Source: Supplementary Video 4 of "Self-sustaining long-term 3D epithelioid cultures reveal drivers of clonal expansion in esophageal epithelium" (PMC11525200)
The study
The authors grow pieces of mouse esophageal epithelium on permeable membrane inserts to make layered sheets of keratinocytes, called epithelioids, and test how closely cell behaviour in them resembles that in the tissue.

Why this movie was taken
It is one of three live-imaging examples of single-cell behaviour in confluent, untreated cultures kept in low-growth-factor medium. Cells come from Rosa26-M2rtTA/TetO-H2BGFP mice; 5 days of doxycycline switched on H2BGFP, which labels nuclei. Confocal stacks of 32 planes were taken every 25 min. Each frame is a z-projection seen from above, and colour shows depth, not different markers: blue is the lowest (basal) level, green the suprabasal level above it, red the top level, assigned by the paper to shedding cells. The printed clock (hh:mm) runs from 00:00 to 39:35 over 96 frames. Scale bar 20 µm. A small yellow square sits near the centre; the paper does not explain it, but it probably marks a followed nucleus.

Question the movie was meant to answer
What happens to the position and depth of individual nuclei in the culture over about 40 h, and when?

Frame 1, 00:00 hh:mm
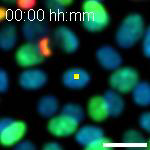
The esophageal epithelium renews itself from its basal layer. Keratinocytes attached to the substrate divide there, and cells that commit to differentiate stop dividing, detach, move up into the suprabasal layers and are finally shed. In the tissue, basal divisions roughly balance loss, and the departure of a differentiating cell is often linked to division of a neighbour. This epithelioid has no blood supply or underlying stroma, so the movie tests whether single cells in a confluent, unperturbed sheet still divide, stay basal or climb. H2BGFP binds chromatin, so it reports nuclear position, depth and mitotic shape, but not cell borders or differentiation markers.

At the start the sheet is already stratified: suprabasal nuclei partly overlap basal ones, as cells stacked in layers would. The marked nucleus lies at the basal level as a smooth oval about 12 µm long, consistent with interphase, and I see no clear mitotic figures around it. Several nuclei have intermediate depths; they may be starting to leave the basal layer, but uneven sheet height could look the same. Near the top, a small, crescent-shaped nuclear remnant probably belongs to a terminally differentiated or dying cell close to shedding. One frame cannot show which cells will rise.

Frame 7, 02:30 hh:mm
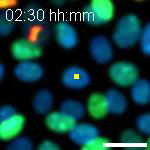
The basal layer is holding its cells here: over two and a half hours none visibly divides, and none convincingly climbs. The marked nucleus stays basal and smoothly oval without condensing its chromatin, so it remains in interphase and shows no commitment to rise that H2BGFP can reveal. Many nuclei look slightly higher near 01:15 and lower again by 02:30, but they shift together, which points to a sheet or focus change and makes the intermediate depths noted earlier weak evidence of departure.

The cells do move sideways. Most neighbours slip a few micrometres past the marked nucleus, mainly in one direction, and some nuclei turn or elongate, as expected if cells gently rearrange within a confluent sheet. The remnant near the top slides several micrometres off the suprabasal nucleus beneath it, so its cell is probably only loosely coupled to that layer. The remnant is still compact and has not been shed. The uncovered nucleus is notched, perhaps by pressure from neighbours.

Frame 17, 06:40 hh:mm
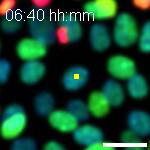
The sheet's top level is moving while the layers beneath largely keep their arrangement. The remnant slides about 12 µm relative to the marked nucleus, mostly between 03:45 and 05:25, then rests over a neighbouring basal nucleus. The suprabasal nucleus it left shifts only 2–3 µm, strengthening the idea that this late-stage cell is weakly attached below. The remnant also changes from a crescent to a compact block, but it has not been shed. The suprabasal nucleus loses its notch and becomes egg-shaped, so its indentation was reversible, probably from local pressure.

The basal layer still shows no division or convincing departure. The marked nucleus turns slightly and becomes rounder, but stays smooth and in interphase. Its higher reading by 06:40 is shared by nuclei at all levels, so the sheet or focus probably shifted. The view appears to follow this nucleus, so the one-directional slip noted earlier may partly reflect its own migration.

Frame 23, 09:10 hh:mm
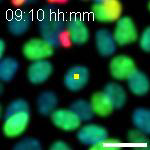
Two cells may now be starting to leave the basal layer, the first plausible departures so far. The nucleus beside the compact remnant matches the marked nucleus in depth at 06:40 but reads higher by 09:10. The large oval nucleus two cells further along also rises relative to the marked one and becomes pear-shaped. Whole-sheet depth swings continue, but both differences persist when all readings dip at 08:45. The nucleus between them stays low, so simple tilting is an unlikely explanation. These cells are probably beginning delamination, loosening from the substrate as they differentiate, though a small, reversible rise within the layer remains possible.

The marked nucleus stays basal and smooth, and no cell visibly divides. Neighbours on one side move about 3 µm toward it while those opposite move less, so cells are locally closing ranks as well as drifting together. The remnant stays compact and unshed, moving only 1–2 µm. A top-level nucleus disappears at the field's edge, but it may simply have left view.

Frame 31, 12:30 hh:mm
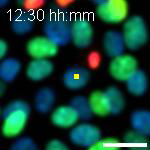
Both cells suspected of leaving the basal layer keep their raised position, so delamination remains the better reading. The nucleus the remnant left stays clearly above the marked one and above the broad basal nucleus next to it. The pear-shaped nucleus grows a waist near 10:25, then smooths into a long oval without condensing, so it is probably being squeezed rather than dividing; it sinks a little from its highest reading but stays far above its starting depth. A third cell may be joining them: near 12:30 the oval nucleus on the side of the marked cell away from the remnant starts to separate from it upward. The marked nucleus reads modestly above the nearest basal nucleus, but the nucleus on the far side of the remnant does the same, so local bulging of the sheet is likelier than departure.

The top level again moves independently. The remnant slides about 16 µm relative to the marked nucleus, roughly 11 µm of it in the first 25 minutes and another 5 µm by 10:00, then slows. This slip-and-hold motion suggests a few weak attachments giving way, perhaps with pulling by surface neighbours. Its chromatin is now a small, smooth oval, still unshed.

Cells on opposite sides of the marked nucleus shift 2–4 µm in opposite directions, a local shear that its own migration cannot explain.

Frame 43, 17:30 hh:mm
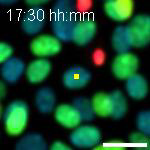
A basal cell is leaving its layer beside the marked cell. The oval neighbour began almost level with the marked nucleus, but over these hours it separates clearly upward and by 17:30 approaches the depth of the lower suprabasal nuclei. The separation holds when all readings dip at 15:50, so sheet or focus movement cannot produce it. Its chromatin stays smooth and undivided, as expected of a differentiating cell that delaminates over many hours; in adult epidermis this can take days (PMC13120672). The pear-shaped cell from 09:10 now partly overlies a basal nucleus it once lay beside, which fits its own rise. The marked nucleus drops back toward basal level by about 15:00, so its earlier modest rise was not a departure, and it remains in interphase. No cell visibly divides.

The top level is active too. A second compact nucleus slides in over the basal cells by 14:10, turns and moves a few micrometres, and is gone by 15:50. Its cell may have been shed, but a similar nucleus at the nearby field edge at 15:50 makes a fast slide out of view just as plausible. The original remnant slips back about 3 µm by 13:20, then creeps to 2–3 µm beyond its starting place, so its hold on the sheet persists.

Neighbours on the remnant's side of the marked nucleus move about 3 µm while those opposite move 1–2 µm, so the local shear continues.

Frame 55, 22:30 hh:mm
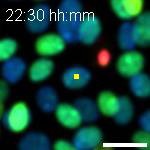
The marked cell shows its first small, lasting rise above basal neighbours. From about 20:00 its nucleus reads higher than the basal nuclei on three sides of it, and the difference survives the alternating higher and lower readings that nearly all nuclei share. The step is small and could still be a reversible rise within the layer. The nucleus stays smooth and oval, so its cell remains in interphase. The oval neighbour that separated earlier now holds its position close to the lower suprabasal nuclei, as expected if it has completed its exit. No cell visibly divides.

The top level has calmed. The remnant drifts only 2–3 µm, about as far and in the same direction as the round suprabasal nucleus beside it, without its earlier jumps. Its cell is therefore currently held by the sheet; my "loosely attached" reading fits only the slip phases. A second top-level nucleus at the field edge is gone by 18:20, but shedding cannot be told from exit.

Below, neighbours on the remnant's side move 2–3 µm while those opposite move about 1–2 µm. In one overlapping pair, the basal nucleus slides diagonally past its suprabasal partner, so cells in different layers still shift separately, probably through slow remodelling of contacts.

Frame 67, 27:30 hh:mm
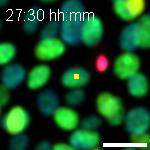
The basal layer has begun to proliferate: three basal cells divide within about four hours, after none in the first 22 h. By 23:20 one nucleus beyond the marked cell has split into two condensed, parallel chromatin plates 12 µm apart, typical of anaphase. A large basal nucleus on the opposite side condenses by 24:35 and is two plates 13 µm apart at 25:00; its earlier size suggests it was probably in G2. Closer to the marked cell, a basal nucleus forms a metaphase-like plate at 26:40 and by 27:05 is two daughters about 14 µm apart, perpendicular to the plate.

Mitotic chromatin reads higher than basal neighbours, probably from rounding of the dividing cell, but the first two daughter pairs return to basal depth. These divisions therefore add basal cells.

The marked cell keeps rising as they happen. Its lead over basal neighbours roughly doubles and persists at 25:50 and 26:15, when the sheet reads low, so only part of its high reading at 27:30 is sheet-wide. Its smooth, uncondensed chromatin argues against mitotic rounding; delamination is likelier. The rise was already under way before the nearest division, so crowding by those daughters did not start it. Another basal nucleus, half hidden below a suprabasal oval, also reads higher by 27:05.

The unshed remnant drifts about 3 µm.

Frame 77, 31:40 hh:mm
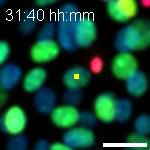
Two cells are now rising out of the basal layer, one slowly and one fast. The marked nucleus extends its lead over basal neighbours and by 31:40 lies close to the depth of the oval neighbour that left earlier; the lead holds when the sheet reads low at 28:45 and 31:40. Its chromatin stays smooth, so gradual delamination remains the best reading. Both daughters of the 27:05 division have settled basally, one right beside it.

The faster case lies beside a fourth division. A large basal nucleus near the suprabasal oval is a metaphase plate at 27:55 and two daughters about 12 µm apart at 28:20; one daughter lands where the half-hidden basal nucleus had been. That nucleus reads well above basal depth at 27:55–28:20, narrows to a small lobe and slides beneath the suprabasal oval by about 29:10, leaving only its edge visible. The incoming daughter then settles near basal depth. The dividing cell probably helped displace a neighbour already loosening, since it had begun to rise before the chromosomes separated. In the tissue, exit and division of neighbours are thought to be coordinated (PMC7080751); here they coincide within about an hour, though one pair cannot prove a link.

The unshed remnant shifts only 2–3 µm, with its neighbours.

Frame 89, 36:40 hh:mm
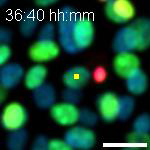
The marked cell has stopped climbing and holds its new position, which makes a brief reversible rise unlikely. From 31:40 to 36:40 its lead over basal neighbours stays about the same, and its depth stays close to that of the oval neighbour that left earlier, both just below the more established suprabasal nuclei. Basal nuclei press up against both cells: the daughter of the 27:05 division and another basal nucleus now touch or tuck slightly under their edges, as expected if the space below is being reoccupied. The nucleus stays smooth, oval and uncondensed, consistent with delamination rather than mitosis or death. The cell has probably weakened its hold on the substrate, though H2BGFP cannot show attachment or differentiation.

No new divisions appear, so the burst has paused in this field. Because the marked cell was already rising before its nearest neighbour divided, the order fits space opening first and division following, but one example cannot show that the two are linked.

The remnant stays within about 2 µm until 35:00, then slides about 4 µm by 36:40 while the round suprabasal nucleus shifts less. Slip-and-hold motion has resumed, without shedding.

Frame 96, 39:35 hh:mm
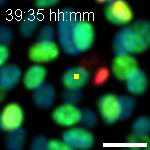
The marked cell ends the movie as a probable delaminated cell in the lower suprabasal layer. At 39:35 its nucleus almost matches the oval neighbour in depth, while the daughter from the 27:05 division and other adjacent nuclei remain basal. Its lead over them has not grown in these last hours, so the higher reading at the end is sheet-wide; the separation itself has lasted about 19 h since it first appeared near 20:00. The nucleus stays smooth and undivided, as expected if the cell has differentiated and weakened its substrate adhesion, though neither is labelled. The oval neighbour is not an original suprabasal cell but one that climbed the same way earlier.

No new division appears. Four divisions stand against at least three probable departures, too few to show balance.

The remnant is still unshed. Between 38:20 and 38:45 it tilts, lengthens from about 7 to 8 µm and reads slightly lower, opposite to the later rise in the sheet, moving less than 1 µm; its cell is probably being turned or deformed by the surface layer. A diffuse top-level signal beside it strengthens, perhaps a degrading nucleus in another cornifying cell.

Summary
An esophageal epithelium maintains itself through basal divisions that replace cells lost by differentiation, upward movement and shedding. For the first 22 h here, no basal cell visibly divides, but cells already leave the basal layer while all layers rearrange slowly. The oval neighbour of the marked cell starts almost level with it, separates clearly between about 12:30 and 17:30, and then stays near the lower suprabasal level. Two other nuclei, the pear-shaped one and the one beside the remnant's early position, rise around 06:40–10:00, stay raised and later overlie basal nuclei, so they are probable departures too. Between about 23:20 and 28:20 four basal cells divide and their daughters settle basally.

The marked cell first stays above its basal neighbours from about 20:00, climbs most between 23:00 and 31:00, then holds. A further basal nucleus rises and slips beneath a suprabasal one at 27:05–29:10 as a daughter of the fourth division takes its place. Delamination therefore usually takes many hours but can end within about two, with no visible loss of nuclear integrity. The top-level remnant slides in jumps (03:45–05:25, 09:10–10:00, 35:00–36:40) between pauses but is never visibly shed.

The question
The movie answers this in good part. Nuclei shift sideways throughout, and most keep their layer. The marked nucleus starts basal, separates from basal neighbours from about 20:00, nears the depth of its already raised oval neighbour by about 31:00 and stays there to 39:35. This fits delamination of a differentiating cell that does not divide during the movie. In the tissue, differentiating cells that have stopped dividing wait in the basal layer before they rise (PMC7080751), which would fit its long basal phase.

The onset is uncertain by a few hours, because shared depth swings blur small differences. A modest earlier rise, around 09:00–13:00, was shared with a basal nucleus on the far side of the remnant and reversed, so it probably reflects local bulging. H2BGFP shows neither differentiation nor substrate detachment, and no basal cell is followed all the way to shedding.

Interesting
1. *Departure before division.* The oval neighbour separated hours before the first division, and the marked cell was already rising before its nearest neighbour divided. Space left by leaving cells might trigger division. Confidence in the order is moderate, in the cause low. Track many cells with a membrane label and a differentiation reporter, then block division or ablate single basal cells and measure neighbours' responses.

2. *A fast exit beside a mitosis.* One basal nucleus slipped under a suprabasal cell as a daughter moved into its place. The coincidence is visible; whether mitotic rounding pushed it out is a guess, since it was already rising. Blocking mitotic rounding while imaging cell borders could test this. More broadly, four divisions fall within about five hours, which may be chance; larger fields with a FUCCI cell-cycle reporter could test for clustering.

3. *A persistent top-level remnant.* One compact nucleus moves by slip-and-hold for almost 40 h without shedding. Motion and retention are clear; weak residual adhesions are my guess. Label desmosomes during imaging, and test whether gentle apical flow or protease inhibition changes the slips and release.

